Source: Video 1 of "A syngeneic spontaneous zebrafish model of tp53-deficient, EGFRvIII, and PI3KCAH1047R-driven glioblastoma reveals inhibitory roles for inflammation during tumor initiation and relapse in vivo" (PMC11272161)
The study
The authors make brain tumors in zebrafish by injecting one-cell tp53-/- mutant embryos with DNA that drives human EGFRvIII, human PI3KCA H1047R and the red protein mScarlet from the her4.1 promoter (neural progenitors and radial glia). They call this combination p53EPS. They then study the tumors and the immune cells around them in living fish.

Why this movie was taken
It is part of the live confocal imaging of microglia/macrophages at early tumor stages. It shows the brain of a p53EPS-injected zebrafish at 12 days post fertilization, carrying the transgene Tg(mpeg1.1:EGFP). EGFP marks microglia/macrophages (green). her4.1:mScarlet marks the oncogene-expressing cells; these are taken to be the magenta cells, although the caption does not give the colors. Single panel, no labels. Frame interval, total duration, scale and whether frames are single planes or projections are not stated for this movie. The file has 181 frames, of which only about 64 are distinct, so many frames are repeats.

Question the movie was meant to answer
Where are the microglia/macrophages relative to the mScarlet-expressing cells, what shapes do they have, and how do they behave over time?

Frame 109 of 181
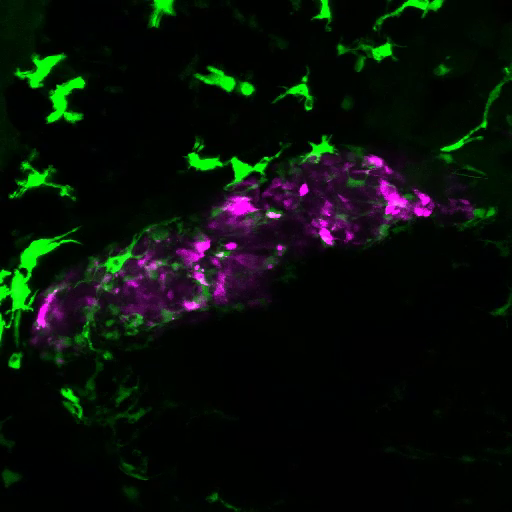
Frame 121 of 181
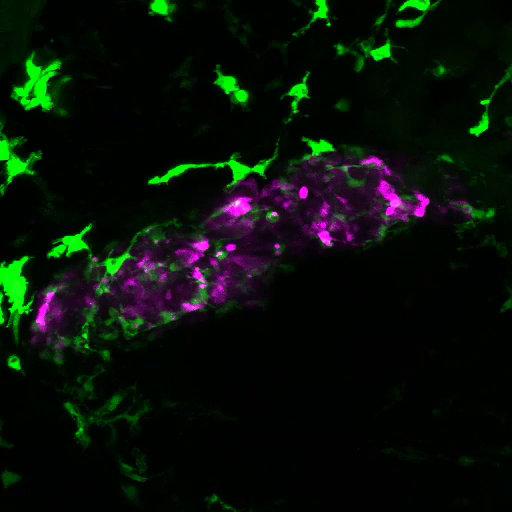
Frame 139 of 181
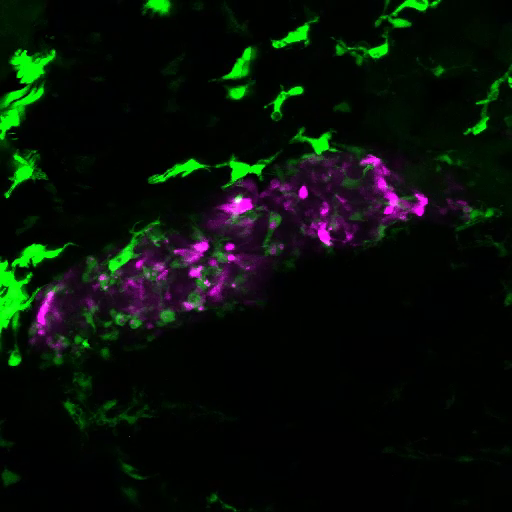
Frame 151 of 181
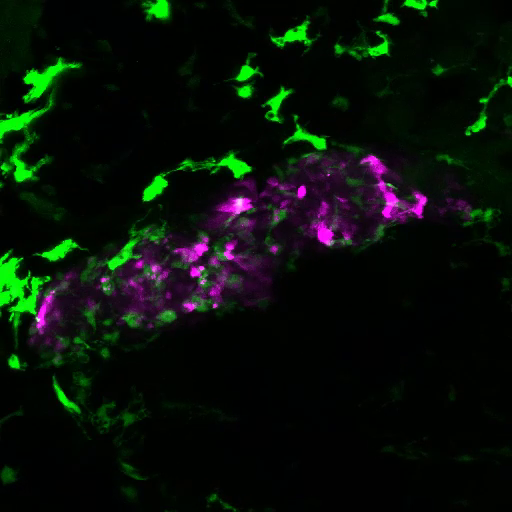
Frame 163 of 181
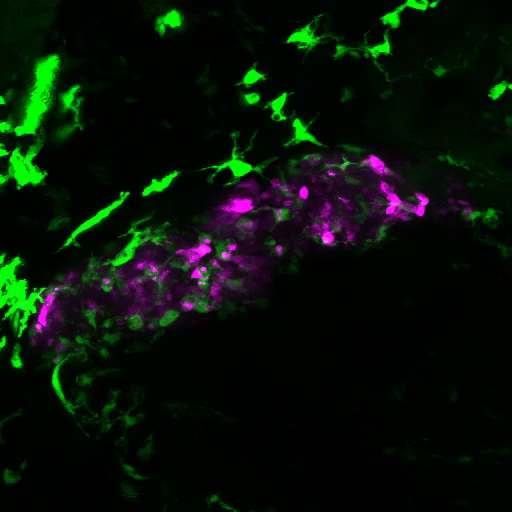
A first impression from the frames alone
Faint intralesional EGFP cells change together from a mesh of processes to rounded, mScarlet-bearing bodies. Seen: early on, the faint EGFP inside the mass is mostly irregular patches and thin processes, with a few round profiles. From about 124-139 many separate, rounder EGFP bodies stand out, several with small mScarlet bodies on or inside them, and some look ring-like by 169-181. The notes follow single dots but do not treat this as a change across the lesion. Inference: a wave of tumor-cell death may be met by resident macrophages switching to phagocytosis at about the same time. New macrophages could also be entering, or the focal depth could be drifting. This would mean clearance occurs inside the mass while the bright cells at the margin only probe.

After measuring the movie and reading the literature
No proven joint rounding of tumor immune cells
In one movie of a young zebrafish brain tumor the dim immune cells look more compact late on, but when single cells were followed only 3 of 10 became rounder and 4 of 10 became less round, and tumor-colored specks inside them did not clearly increase, so a joint switch to eating tumor cells is not supported.

Two tests matter most and both weaken the finding. First, a cell count. From 26 faint EGFP bodies seeded in the middle of the lesion at f115, 10 could be followed; 3 of 10 became rounder after f133 and 4 of 10 less round (p=0.77), and six earlier windows looked the same, with 1-5 rounder of 10-13. Second, focus: blurring the earlier green images by only 0.4-0.6 px reproduces the apparent change. Registering depth in raw stacks, which would decide, cannot be done from this file.

What remains is a change in the picture as a whole. The share of faint EGFP area in compact cores rises from a mean of 0.535 to 0.612 at about f127 in the middle of the lesion. It is clean in 1 of 4 strips, borderline at 3 of 5 settings, and absent in the far half and below the mass. Two other shape measures were uninformative. So the first reader saw something, but 'across the lesion' and 'together' are too strong.

Two cells picked by eye do round up. Cell A is round at f133-157 and B only at f151-163; both then lose the shape. This shows that rounding occurs in place and can reverse. It does not show that the population switches.

The mScarlet part does not hold as a change. EGFP-ringed red puncta are 20.2 before and 22.1 after, against nulls of 11.4 and 11.7; red puncta go from 98 to 91. White or ringed profiles are already visible early. Peak counts stay at 26-28, which argues against a large influx. mScarlet falls gradually in both halves, probably by bleaching (inference). Death, phagocytosis and cause are untested.

The source paper already reports rounded, mScarlet-bearing EGFP+ cells inside the mass, in text, Fig. 3L and Fig. 3M (about 87%). Fig. 3 supplement 1 and author response images 1 and 3 do not add a time course. Rounding on engulfment is known (PMC4553390), and amoeboid microglia near pre-neoplastic cells can phagocytose less (PMC9306864), so shape alone cannot be read as clearance.

Verdict: the state is real and already in the source paper; the coordinated late switch is unproven, with ordinary shape cycling plus possibly slight focus change the best account.

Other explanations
1. Small green focus or depth change in the projection makes the field look more compact (about 0.30; may add to the above). For: 0.4-0.6 px blur suffices; falling green sharpness in x110-200; low-end red step at f127-133; field steps while tracked cells do not. Against: red sharpness does not fall, no step in the far half or below. The deciding test, depth registration of raw stacks, cannot be run.
2. Coordinated wave of tumor-cell death met by phagocytosis (about 0.05). Against: red puncta 98 to 91, ringed 20.2 to 22.1 against nulls 11.4 and 11.7; 3 of 10 cells rounder. Needed but impossible here: death and acidic-compartment reporters.
3. Influx of round macrophages (about 0.05). Against: peak counts 26 at f115, 27 at f133, 28 at f145; faint-EGFP area 3,459-4,058 px up to f121 and 3,940-4,424 px after. That small area rise runs slightly for it, and unlinked cells are not traced.
4. Phototoxicity (about 0.05). For: about 30% gradual mScarlet loss, probably bleaching. Against: bright outside cells keep moving, frame turnover 0.48-0.66 after f127 against 0.44-0.71 before; no general rounding.

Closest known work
Nearest: PMC11272161 (source, passages and Fig. 3 opened): rounded EGFP+ cells with mScarlet puncta inside lesions, reported as a state. Only the late field-level compactness is left as new, and it is not secured.
PMC4553390 (passages opened): zebrafish microglia become spherical within minutes when engulfing an ablated neuron; differs in injury and spinal cord.
PMC9306864 (passages opened): pre-neoplastic cells in zebrafish brain make microglia amoeboid with REDUCED phagocytic activity; rounding is not evidence of clearance.
PMC5821457 (passages opened): amoeboid microglia in contact with AKT1 cells, no phagocytosis seen.
PMC9674339 (passages opened): one-at-a-time engulfment by branches; reversible amoeboid shape after microtubule loss.
PMC5124743 (passages opened): contact with human glioma cells without engulfment.

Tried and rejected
Lesion-wide joint rounding: 3 of 10 up, 4 of 10 down. Death wave: no rise in red or clear rise in ringed puncta. Influx: near-constant peak counts. One cell driving the field step: excluded by removing cell A. Dying fish: outside cells keep moving. Unregistered frame-1 comparison exaggerated the change because of drift; registered r is 0.74-0.96. Blobness and round-segment counts were uninformative. My first draft gave cells A and B too much weight: they were picked because they looked round.

